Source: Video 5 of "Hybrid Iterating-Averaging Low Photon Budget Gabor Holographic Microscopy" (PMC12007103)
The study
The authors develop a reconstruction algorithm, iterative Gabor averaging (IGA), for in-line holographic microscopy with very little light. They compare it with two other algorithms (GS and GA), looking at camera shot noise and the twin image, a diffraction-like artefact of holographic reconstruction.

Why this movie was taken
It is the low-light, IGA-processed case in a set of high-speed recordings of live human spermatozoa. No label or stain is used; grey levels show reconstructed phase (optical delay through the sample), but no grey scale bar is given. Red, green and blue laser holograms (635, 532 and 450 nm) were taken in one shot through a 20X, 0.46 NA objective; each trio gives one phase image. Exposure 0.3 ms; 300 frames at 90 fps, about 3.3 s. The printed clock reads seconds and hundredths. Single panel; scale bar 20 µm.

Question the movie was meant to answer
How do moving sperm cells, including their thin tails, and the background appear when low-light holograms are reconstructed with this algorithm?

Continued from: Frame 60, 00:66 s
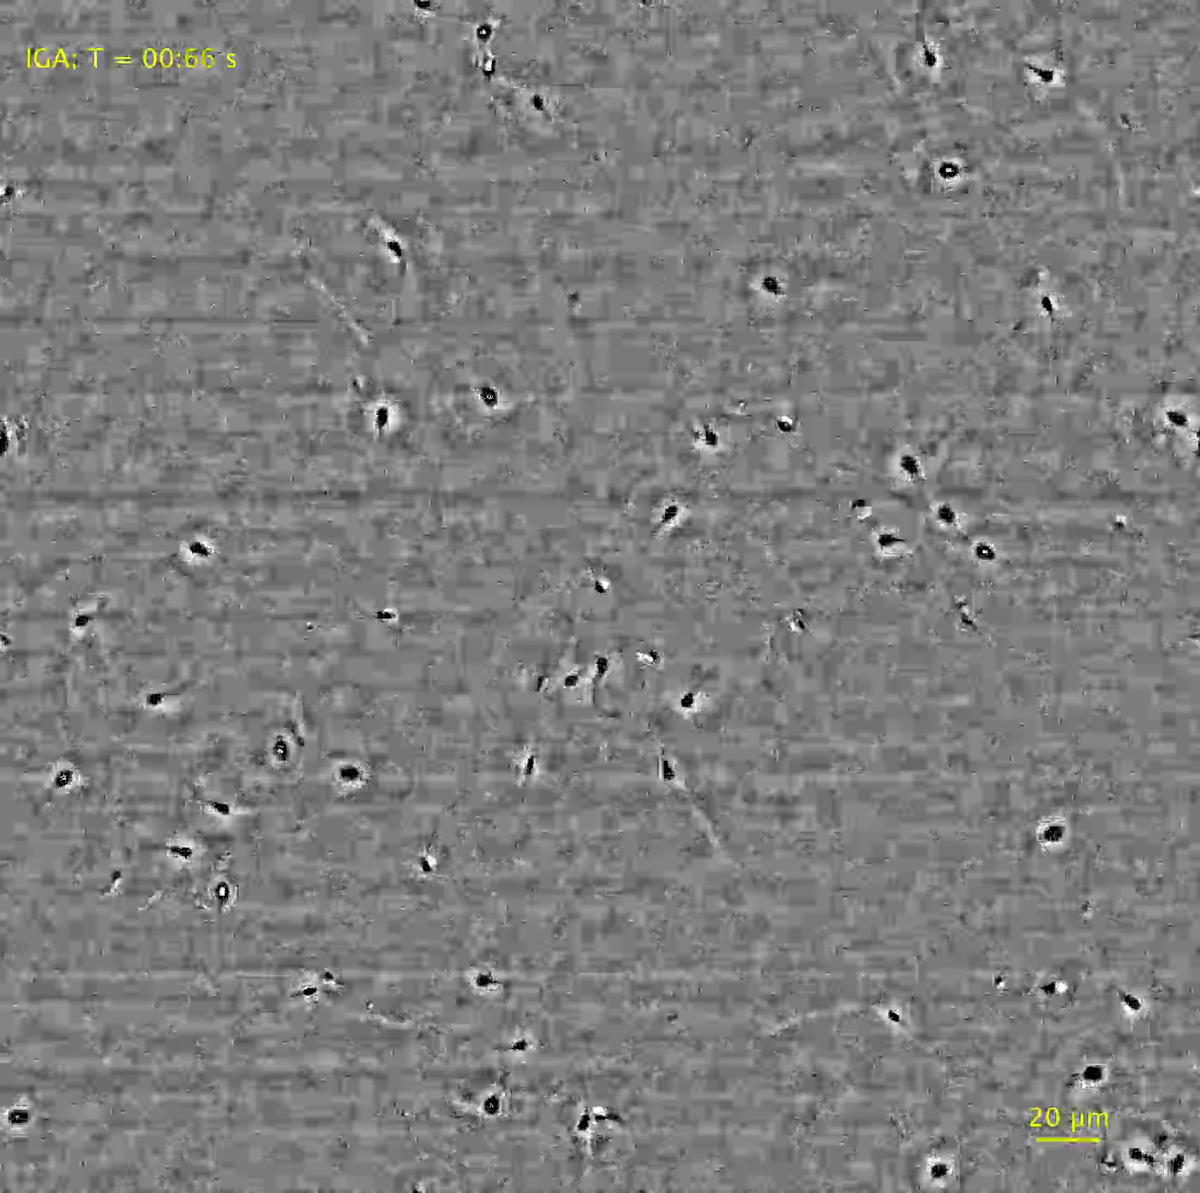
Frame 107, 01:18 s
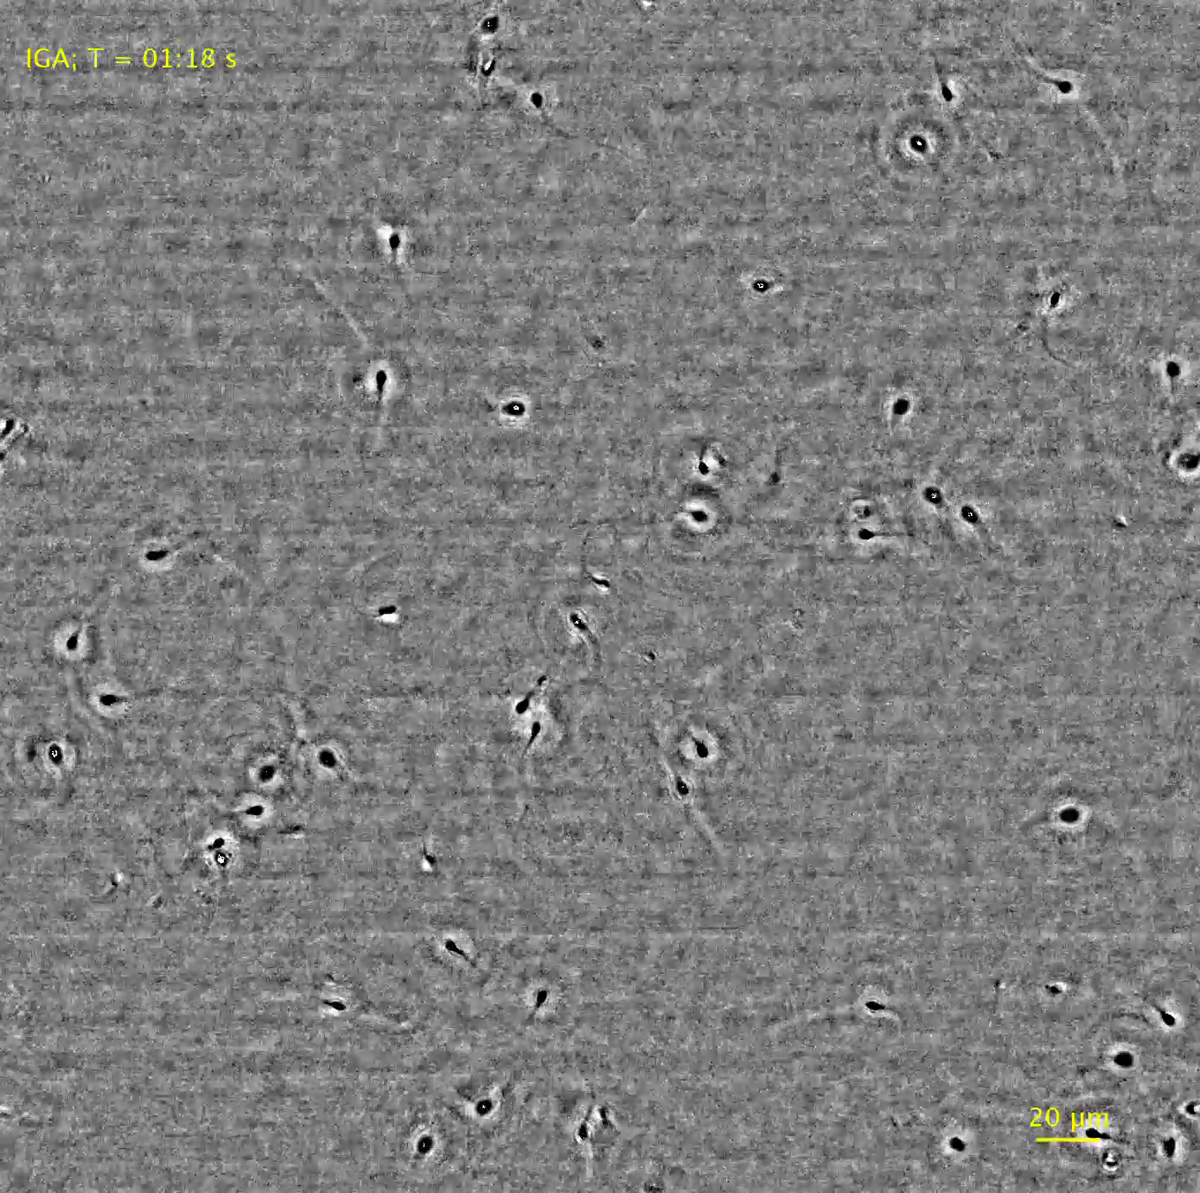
The motile sperm are still progressing rather than only wobbling, so their flagella keep producing net thrust over another 0.52 s. Their heads swing about the path at roughly 6–9 Hz, some three to five swings in this interval, by about half a micrometre to 1 µm either side. Many have travelled about 6–19 µm, or 12–36 µm/s in a straight line. The cell above the central-right pair goes farthest, while two at left advance head-first with the flagellum trailing. Headings still differ, against a shared current. Wide variation in speed between neighbours could reflect beat strength, vertical motion or curved paths.

The small cell left of the central group has barely moved and shows no regular swing, so immotility remains likely. One in the top cluster also stays near its place, yet its head swings at about 6 Hz, so it is beating while held or making very little headway.

Several sperm now sit on or near pale arcs that extend ahead of their heads, where no trailing tail could lie. This supports background-subtracted swimming paths. Several true, dark flagella are traceable again because background blockiness has eased, so their reappearance does not mean beating restarted.

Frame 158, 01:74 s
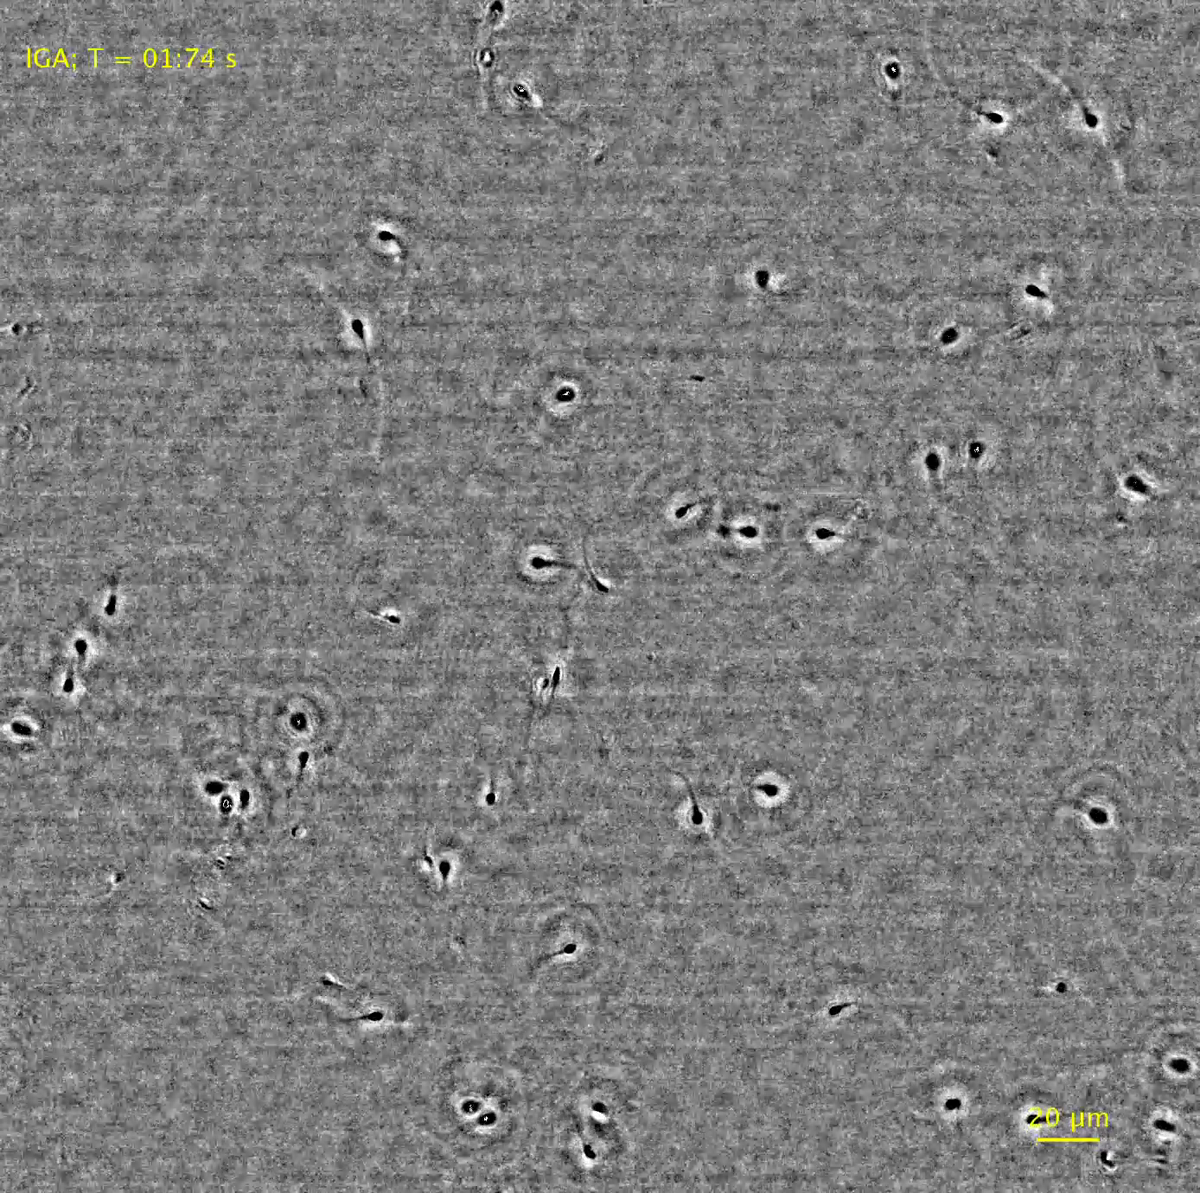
Flagellar thrust is still carrying the motile sperm along, but the clock hides part of the swim. Between 1.31 and 1.32 s nearly every motile sperm jumps about 4–14 µm in a single frame, mostly onward along its own path, while stationary cells stay put. No flagellum could do this in 11 ms, so recording was probably interrupted for roughly half a second of swimming, judged from the speeds on either side. Displacements across this interval therefore cannot be divided by 0.56 s. From 1.32 s onward many sperm cover about 5–11 µm in 0.42 s, or 12–27 µm/s. The sperm at upper left has advanced about 18 µm in all, close to 17 µm/s once the missing time is allowed for, so it has not sped up.

The upper-left sperm has moved head-first along its pale arc, which now extends both ahead of and behind it. This is strong evidence that the arc is a background-subtracted swimming path.

Near the centre, one sperm turns its neck from nearly vertical to nearly horizontal without visibly reversing in the last 0.08 s. That could be a wide yaw or a real change of heading. Three sperm at left now lie in file, but appear to move in differing directions, so this is probably chance rather than coordinated swimming.

The small cell left of the central group stays within about 2 µm. Its short tail is now traceable, but no net propulsion results.

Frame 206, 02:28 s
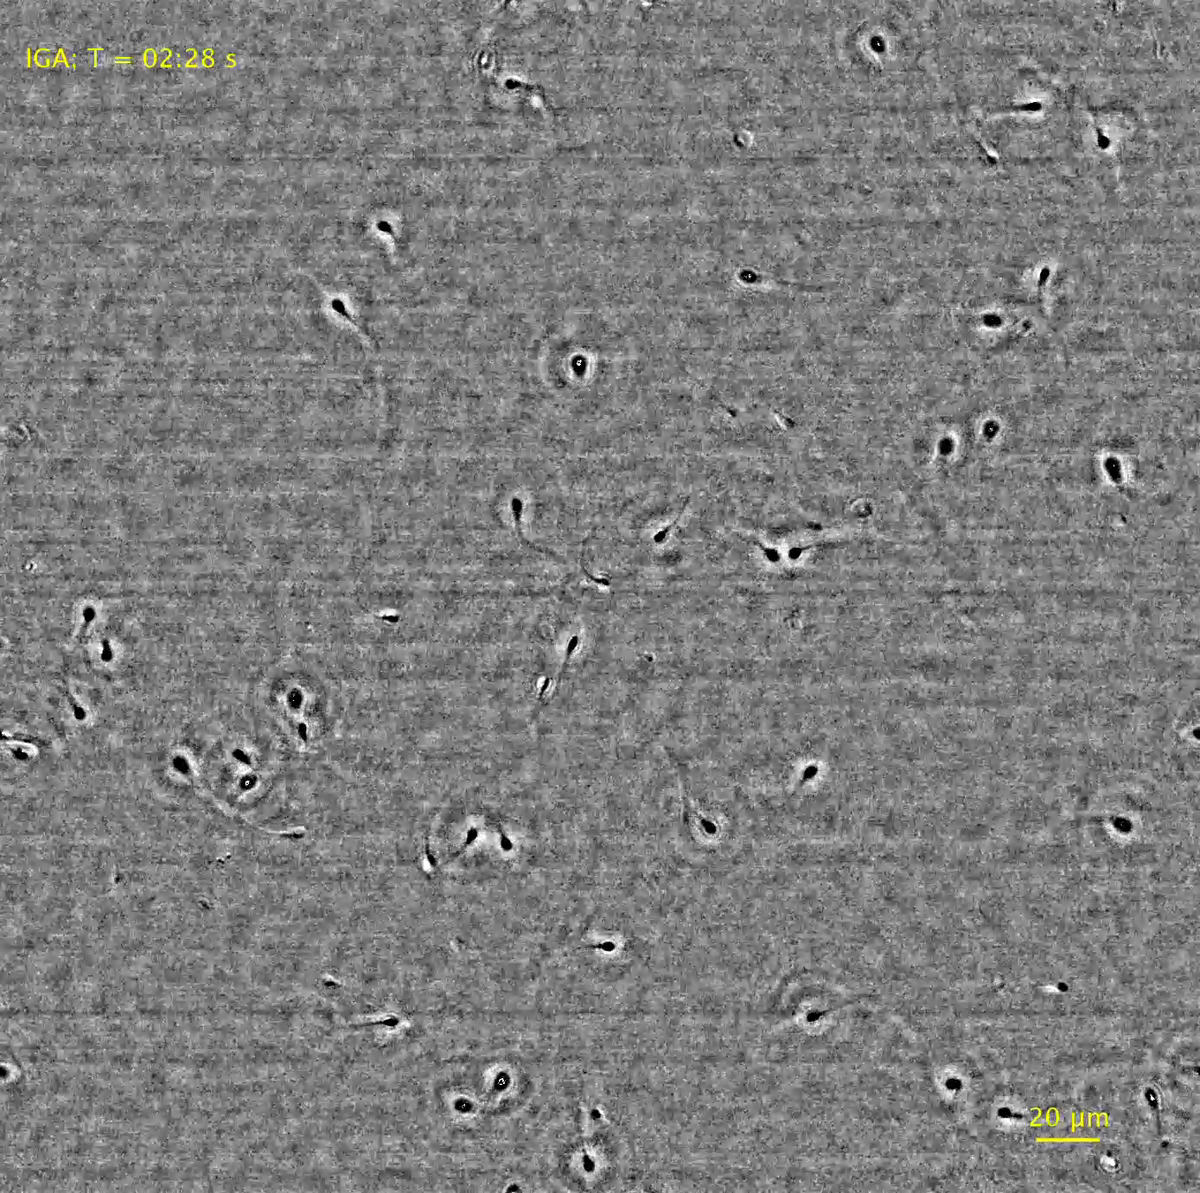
Flagellar thrust continues to carry the motile sperm along their own headings over 0.54 s, with heads swinging at roughly 5–8 Hz, so about three or four swings. Many cells move 8–19 µm (15–36 µm/s). The upper-left sperm advances about 9 µm, or 16–17 µm/s, the same pace it kept from 1.32 s, so it has not slowed.

At left, the former file has broken up: one sperm moves opposite to the other two, each leading with its head and trailing its tail, as expected if the alignment was chance. In the central-right group, two sperm swim toward each other at about 15–22 µm/s each until their heads lie 7–8 µm apart with tails splayed outward. Crossing paths explain this without attraction.

The sperm left of centre with the horizontal neck soon swung it back and has moved about 19 µm, mostly along its earlier neck direction, so the horizontal neck was a wide yaw rather than a lasting turn. Its curved-tailed neighbour barely moves, yet its tail goes from straight to hooked and back and its head pivots by about 1 µm, near 6 Hz. This flagellum is beating, so the cell is probably held at its head rather than immotile.

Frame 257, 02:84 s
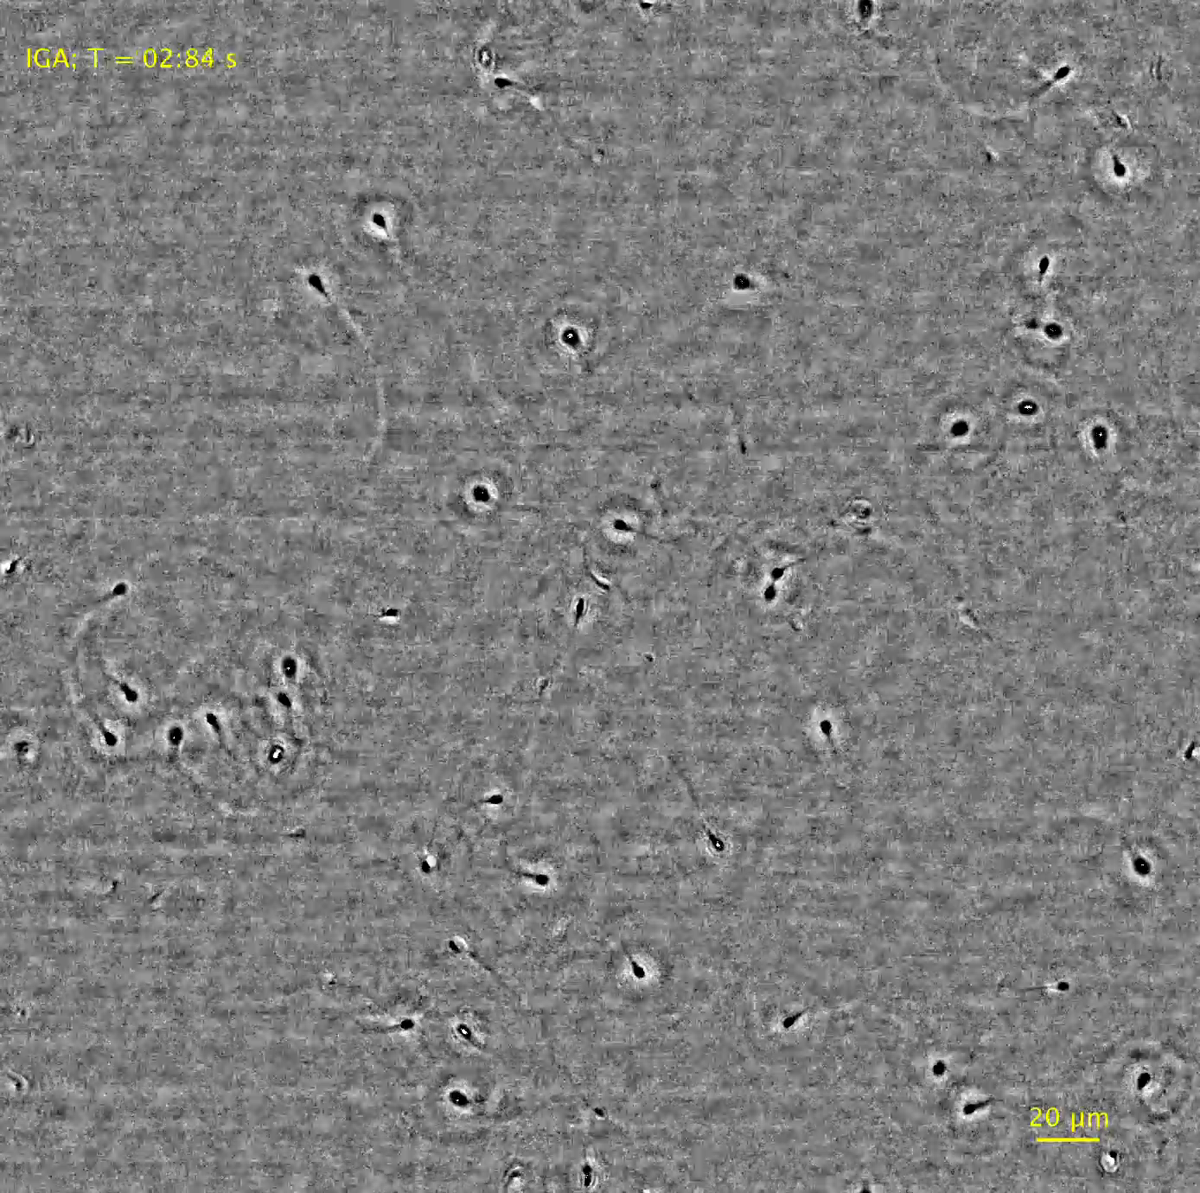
Flagellar thrust still carries most motile sperm forward, with no general slowdown over 0.56 s, or about three or four head swings. Many advance about 9–19 µm (16–34 µm/s). The upper-left sperm covers 11–12 µm, about 20 µm/s, well within its usual pace.

Two close encounters end differently. In the pair below the left of centre, each sperm leads with its head in roughly opposite directions, and their heads separate from about 11 to nearly 30 µm, as independent swimmers should. The central-right pair closes until the heads overlap in projection near 2.56 s, about 5 µm between centres, and then both turn so that their heads point the same way with their tails trailing behind. One now swims about 7 µm ahead of the other, which is why the line joining them has turned nearly upright. Both kept moving at roughly 12–28 µm/s throughout, so they did not block or stick to each other. Their shared heading could come from steric or hydrodynamic interaction, or simply from two curved paths merging; this view cannot tell, nor show contact.

The curved-tailed cell near the centre stays in place while its tail flips between straight and hooked and its head swings at about 6 Hz, so it is beating while held. The small cell left of the central group still barely moves and shows no such rhythm, which fits immotility better.

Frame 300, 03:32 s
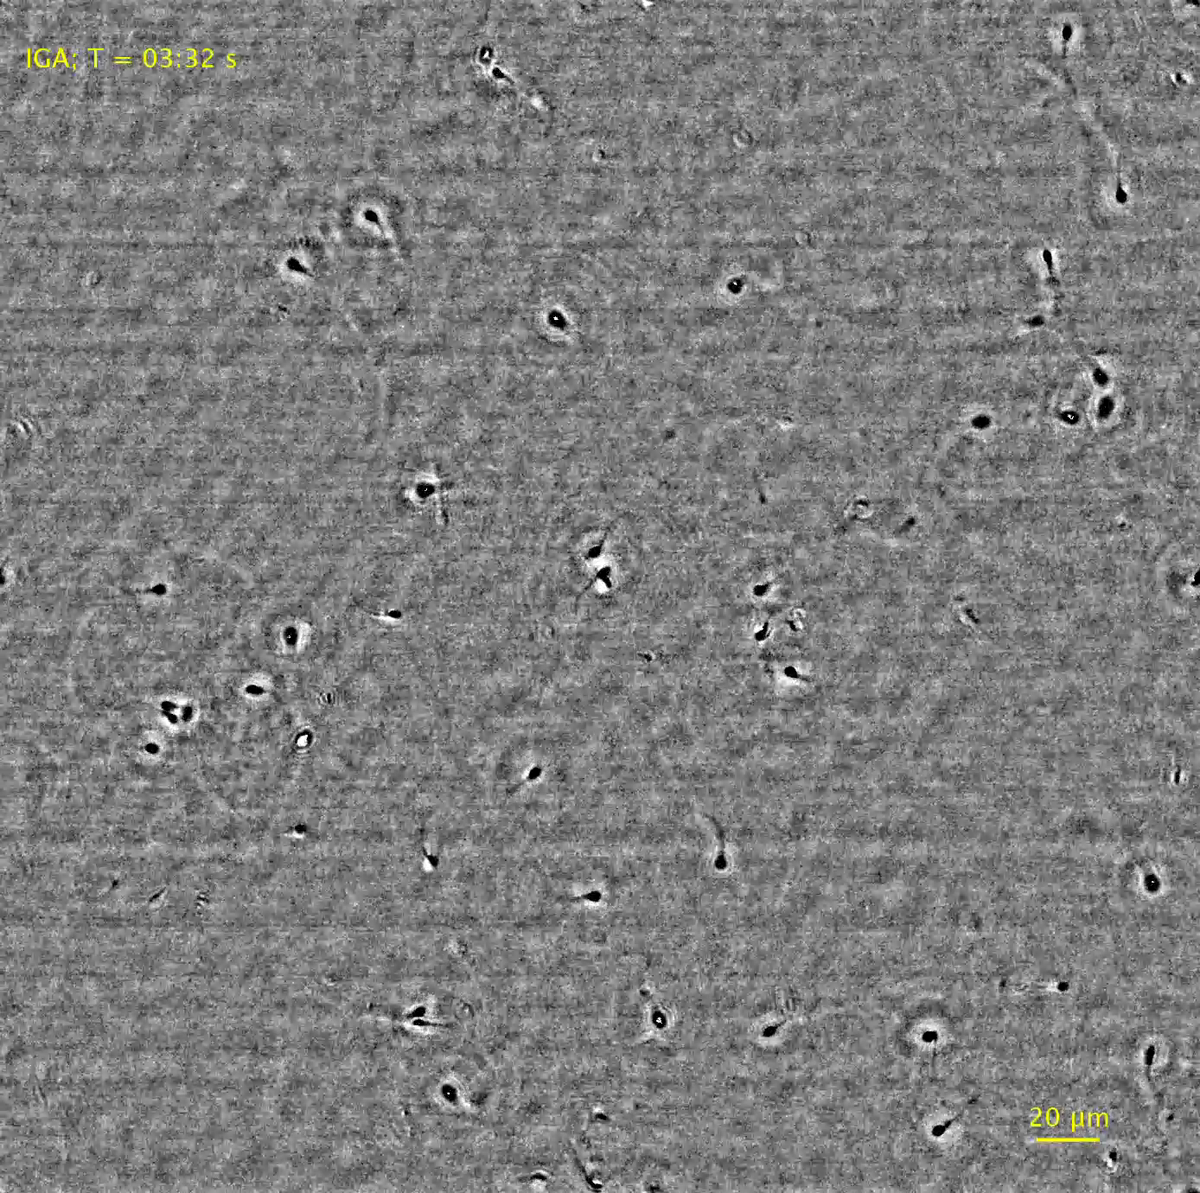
Flagellar thrust is still moving most motile sperm forward as the recording ends, with no general slowdown over 0.48 s, or two to three head swings. Many advance 8–20 µm (17–42 µm/s), and the upper-left sperm keeps its steady pace with 8–9 µm.

By now the paths are long enough to show that many sperm swim along arcs, commonly of about 20 µm radius, and one right of centre has drawn most of a circle. Clockwise and anticlockwise paths are about equally common, so no current or shared cue is steering them. In human sperm, an asymmetric, planar beat gives a circular path (PMC8249298), which is a likely cause here, though nearness to the glass may add to it.

The leading sperm of the central-right pair has pulled ahead, so their heads are now about 15 µm apart. Other curved paths converge: three sperm near the right edge close from 27–39 µm apart to 10–18 µm, three heads crowd together at left, and a swimmer reaches the tethered, curved-tailed cell near the centre. Chance crossing suffices; this projected view cannot show contact.

The small cell left of the central group remains in place despite its visible tail, strengthening immotility or attachment. Several pale arcs now lie behind swimmers, as expected for paths left by whole-recording background subtraction.

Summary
Each sperm is a self-propelled cell: in human sperm generally, dynein bends the flagellum, and waves travelling toward the tip push the head forward. From 0.00 to 0.08 s, heads and necks turned through large angles while most heads shifted only about 1 µm per step, so yaw hid progress. By 0.66 s net swimming was clear, and most swimmers kept about 10–30 µm/s to the end without general slowing. Their heads swung about the path at typically 5–9 Hz, so each half-second held only about two to five swings. This is slower than the roughly 20 Hz beat reported for tethered human sperm (PMC5680276); a cool sample is one possible reason, but no temperature is given here. Many paths curve, with radii near 20 µm and both senses of turning. Neighbours met and parted independently. A few cells stayed within a few µm; at least one of them, near the centre, beat its tail at about 6 Hz, so it was held rather than immotile.

The clock is not continuous: between 1.31 and 1.32 s almost every swimmer jumps 4–14 µm, mostly along its path, so about half a second is missing. The same jump appears in the GS and GA versions of this recording. Sperm at upper left and upper right swam along pale arcs already present at 0.00 s, so these arcs almost certainly come from background subtraction over the whole recording.

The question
Heads stay clear enough to follow at every time shown, except where cells cluster. Tails are only partly recovered: many fade after 10–25 µm of a flagellum about 50 µm long, probably from tapering, defocus and noise. The frames at 0.00, 0.06 and 2.28 s show the best tails, while 0.66 s shows the worst. From about 0.28 to 0.65 s neighbouring frames blend and background grain is lost, suggesting video compression rather than reconstruction or cell behaviour. The background is grainy and horizontally banded, with rings around heads and pale swimming paths.

The companion movies show what the algorithm adds. In the first frames, background noise under IGA is about a quarter lower than under GS and close to GA, while the ringing around heads is as weak as under GS and less than half that under GA. One lower-left tail stands out from noise by a factor of 2.6 under IGA, 1.8 under GS and 3.3 under GA. IGA therefore keeps most of GA's noise reduction with few of its rings. The brighter 4 ms IGA recording, of a different field, shows many tails much farther, so low light still costs tail length.

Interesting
1. One sperm, above and right of the central group, swings its head through a wide angle about every 0.3 s from the start until at least 1.3 s, less regularly later, yet advances only about 13 µm. Most neighbours swing about twice as fast. It may beat slowly or roll slowly. I am fairly sure of the rhythm, but not its cause. Tracking head angle and tail curvature together, at controlled temperature, would separate these.

2. A sperm near the centre keeps its head within a few µm while its tail goes from straight to hooked and back, and its head pivots, at about 6 Hz. It is beating but probably tethered; confidence is high for the beat and moderate for the tether. Its rate matches that of free swimmers, so attachment has not obviously changed the beat. A non-adhesive chamber would test whether such cells swim when released.

3. Some heads briefly gain bright centres, as in one lower-right swimmer at 0.06 s that is dark at 0.00 and 0.66 s. This could mark roll or depth change, or a phase artefact; confidence is low. Three-dimensional tracking against fixed sperm at known tilts and depths would tell.

